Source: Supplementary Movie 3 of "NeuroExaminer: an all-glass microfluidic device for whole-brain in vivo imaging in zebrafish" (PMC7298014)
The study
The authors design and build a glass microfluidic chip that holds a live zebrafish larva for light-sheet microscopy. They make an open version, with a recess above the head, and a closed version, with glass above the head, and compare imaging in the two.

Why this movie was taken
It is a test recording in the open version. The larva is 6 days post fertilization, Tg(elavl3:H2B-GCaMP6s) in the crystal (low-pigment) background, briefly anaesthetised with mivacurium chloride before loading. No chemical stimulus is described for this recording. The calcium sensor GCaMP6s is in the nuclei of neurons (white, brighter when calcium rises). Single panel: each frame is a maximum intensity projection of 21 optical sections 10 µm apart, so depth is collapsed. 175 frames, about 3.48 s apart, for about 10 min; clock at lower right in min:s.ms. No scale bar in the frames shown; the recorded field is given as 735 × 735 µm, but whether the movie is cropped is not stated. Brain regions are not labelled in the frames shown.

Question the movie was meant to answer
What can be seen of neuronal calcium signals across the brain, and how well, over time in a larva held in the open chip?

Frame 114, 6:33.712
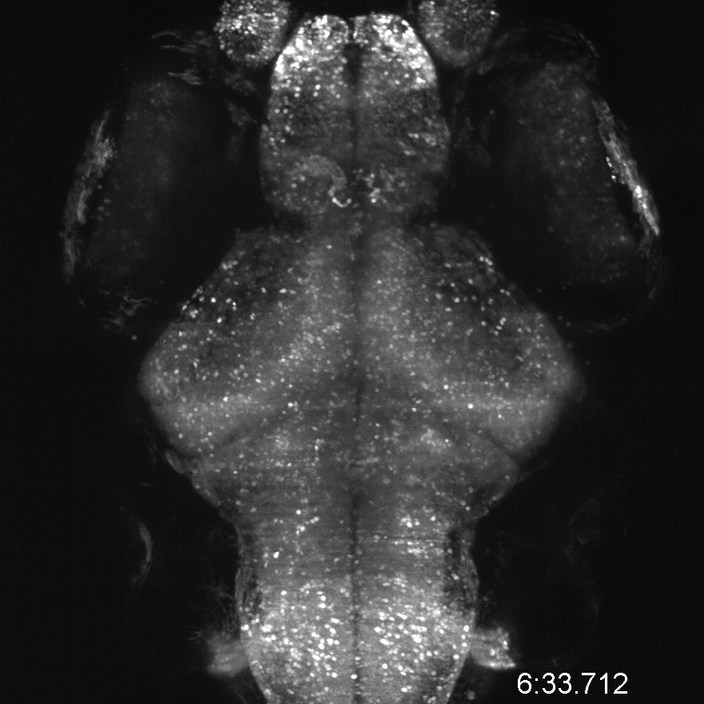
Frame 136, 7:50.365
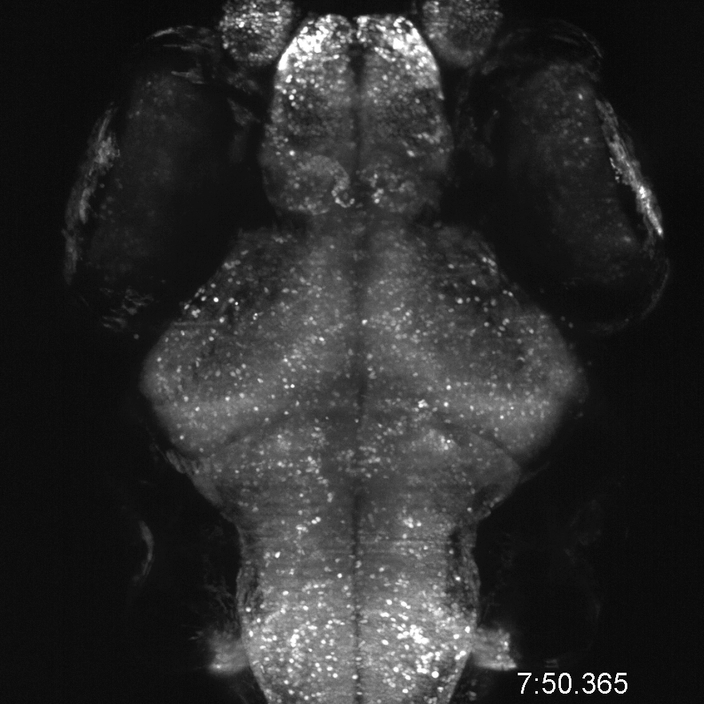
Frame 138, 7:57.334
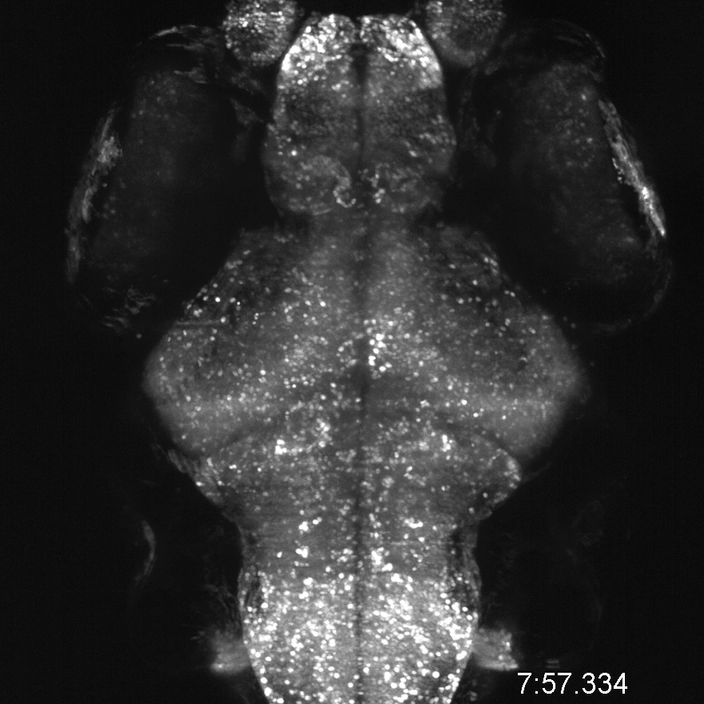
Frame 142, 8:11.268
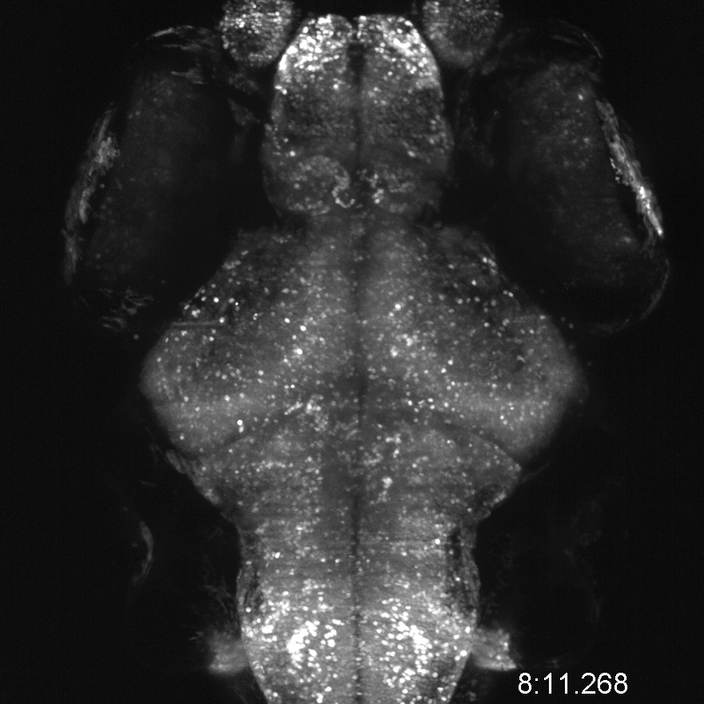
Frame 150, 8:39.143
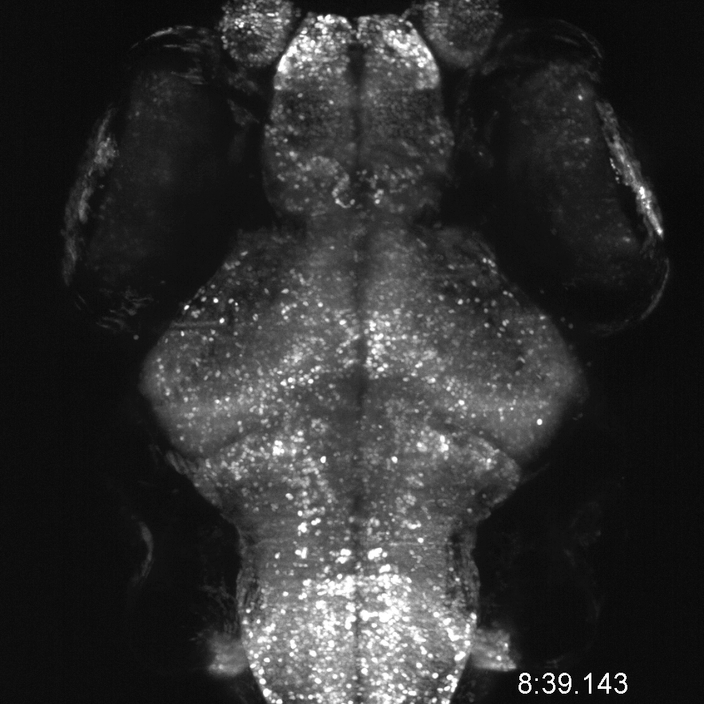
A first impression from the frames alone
A right-sided compact cluster appears after several motor-like events and has no obvious left partner. Seen: a small rounded group right of the midline stands out at 8:04 to 8:11, 8:49 and 9:14 to 9:17, each time as a burst wanes. A similar group in about the same place shows at 6:37 and 6:54, after the bilateral rostral flare and sideways head jump at 6:26. No equally compact left group is evident in the frames shown. Most hindbrain motor populations are paired. Inference: it may be a post-movement or failure-of-movement signal, or a paired nucleus whose left half is inactive or outside the sampled sections.

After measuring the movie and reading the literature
"Unpaired" right hindbrain cluster alternates with left partner
In one young zebrafish, a bright spot right of the hindbrain midline looks unpaired in the flattened movie, but the depth-resolved movie shows a left partner that, in the quiet part of the recording, is dim at each of four right peaks and bright between them, as in a known circuit that biases turning.

What cannot be shown comes first. There is no tail or eye recording, atlas or marker, so neither the group's identity nor its link to movement can be tested. The pattern was found in one fish and not convincingly in the two other recordings examined (0 of 2).

The bright spot right of the midline is real. After drift correction it is at one place in 4 of 4 frames measured, at 30-70 µm depth with a maximum at 50 µm. It is not a saturation effect.

Two parts of the first reading fail. First, the group is not tied only to burst ends. It follows 3 of 3 complete late bursts, but 4 of its 12 peaks fall in the quiet stretch with almost no hindbrain rise. The head shift at 6:26 exists, without a hindbrain-wide flare.

Second, it has a left partner. The flattened projection shows nothing clear there. In single planes during the quiet stretch, the mirrored group correlates at -0.81 after slow detrending, with no removal of shared signal; the lowest shifted value is -0.53, and the median of 98 mirrored pairs is +0.57. At 8 of 8 peaks of either side, the other side is low. Over the whole movie, after removing shared activity, the correlation is -0.80, and held-out halves give -0.82 and -0.79.

The evidence against a simple seesaw is equally plain. Without that removal the whole-movie value is only -0.26, and a held-out test can fail. Only 16 of 23 peaks have a low partner. In the late bursts both sides rise together, left a frame or two earlier, and the left is still falling as the right peaks.

Place and alternation match the anterior rhombencephalic turning region, or hindbrain oscillator, described by Dunn 2016 and Wolf 2017; its pace varies with fish and temperature, which may explain the slow cycle here. I put this at about 0.85. Head-direction cells lie just in front but fit less well. Mutual inhibition and turning are known from those papers, not tested here.

In both recordings from the closed chip, mirrored sites gave inconsistent held-out values, positive once the shared-signal removal was dropped. A left rostral patch active with the right group is also unstable between halves.

The source paper uses the fish to demonstrate imaging; its figures and the supplementary passages examined do not plot or mention this alternation. The result is a known circuit, probably seen in a methods movie: ordinary, scored low.

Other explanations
1) Post-movement or failure-of-movement signal as the main account (about 0.07): for, 3 of 3 complete late bursts are followed in 1-2 frames; against, 4 of 12 right peaks come in the quiet stretch with hindbrain rise at most 1.9. Turn-triggered ARTR activity allows both; not testable without tail recording.
2) Head-direction (r1π) neurons of rhombomere 1 (about 0.05 as main): for, adjacent with antiphase partners; against, left-rostral is in phase with right-caudal, where a simple ring predicts opposition, though that rostral patch is itself unstable.
3) Truly one-sided nucleus (<0.02): excluded by the left partner in this fish.
4) Artefact (<0.02): fixed place, one depth, little saturation. Opposition made by regression: excluded for the quiet stretch, where none was used, but not for the burst periods.

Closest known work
Nearest: PMC4841782 (Dunn 2016, opened, passages): left/right ARTR clusters in light-sheet recordings including H2B-GCaMP6f larvae, fluorescence decaying over 5-10 s after an ipsilateral turn while the contralateral ARTR falls; weak flipped-side cerebellar tuning. Same place, pairing and opposition; it has behaviour, this movie does not.
PMC5608914 (Wolf 2017, opened, passages): antiphase rh1-3 oscillator, period about 20 s; here slower, about 60-100 s before 7:50.
PMC10171858 (Wolf 2023, opened, passages): alternation frequency rises with temperature and varies between fish; temperature here not found in the passages read.
PMC10166860 (Petrucco 2023, opened, passages): rh1 head-direction ring with, just caudal, left/right rh2-3 clusters tied to swim side.
PMC12803470 (title/abstract only). Left as new: nothing established; a slow cycle in one fish and an unstable rostral patch.

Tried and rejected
Mirrored ROI in the projection looks flat; the single planes show the partner, so the projection test was insensitive. Whole-movie correlation without regression is weak or fails (-0.26; held-out +0.08 and -0.53). Replication in closed-chip recordings rejected: earlier negative values did not hold out consistently and are positive without regression. Rostral patch not promoted. Ring model judged a poor fit. My earlier wording that the left side is off exactly when bursts end is withdrawn: it is falling, not yet low.

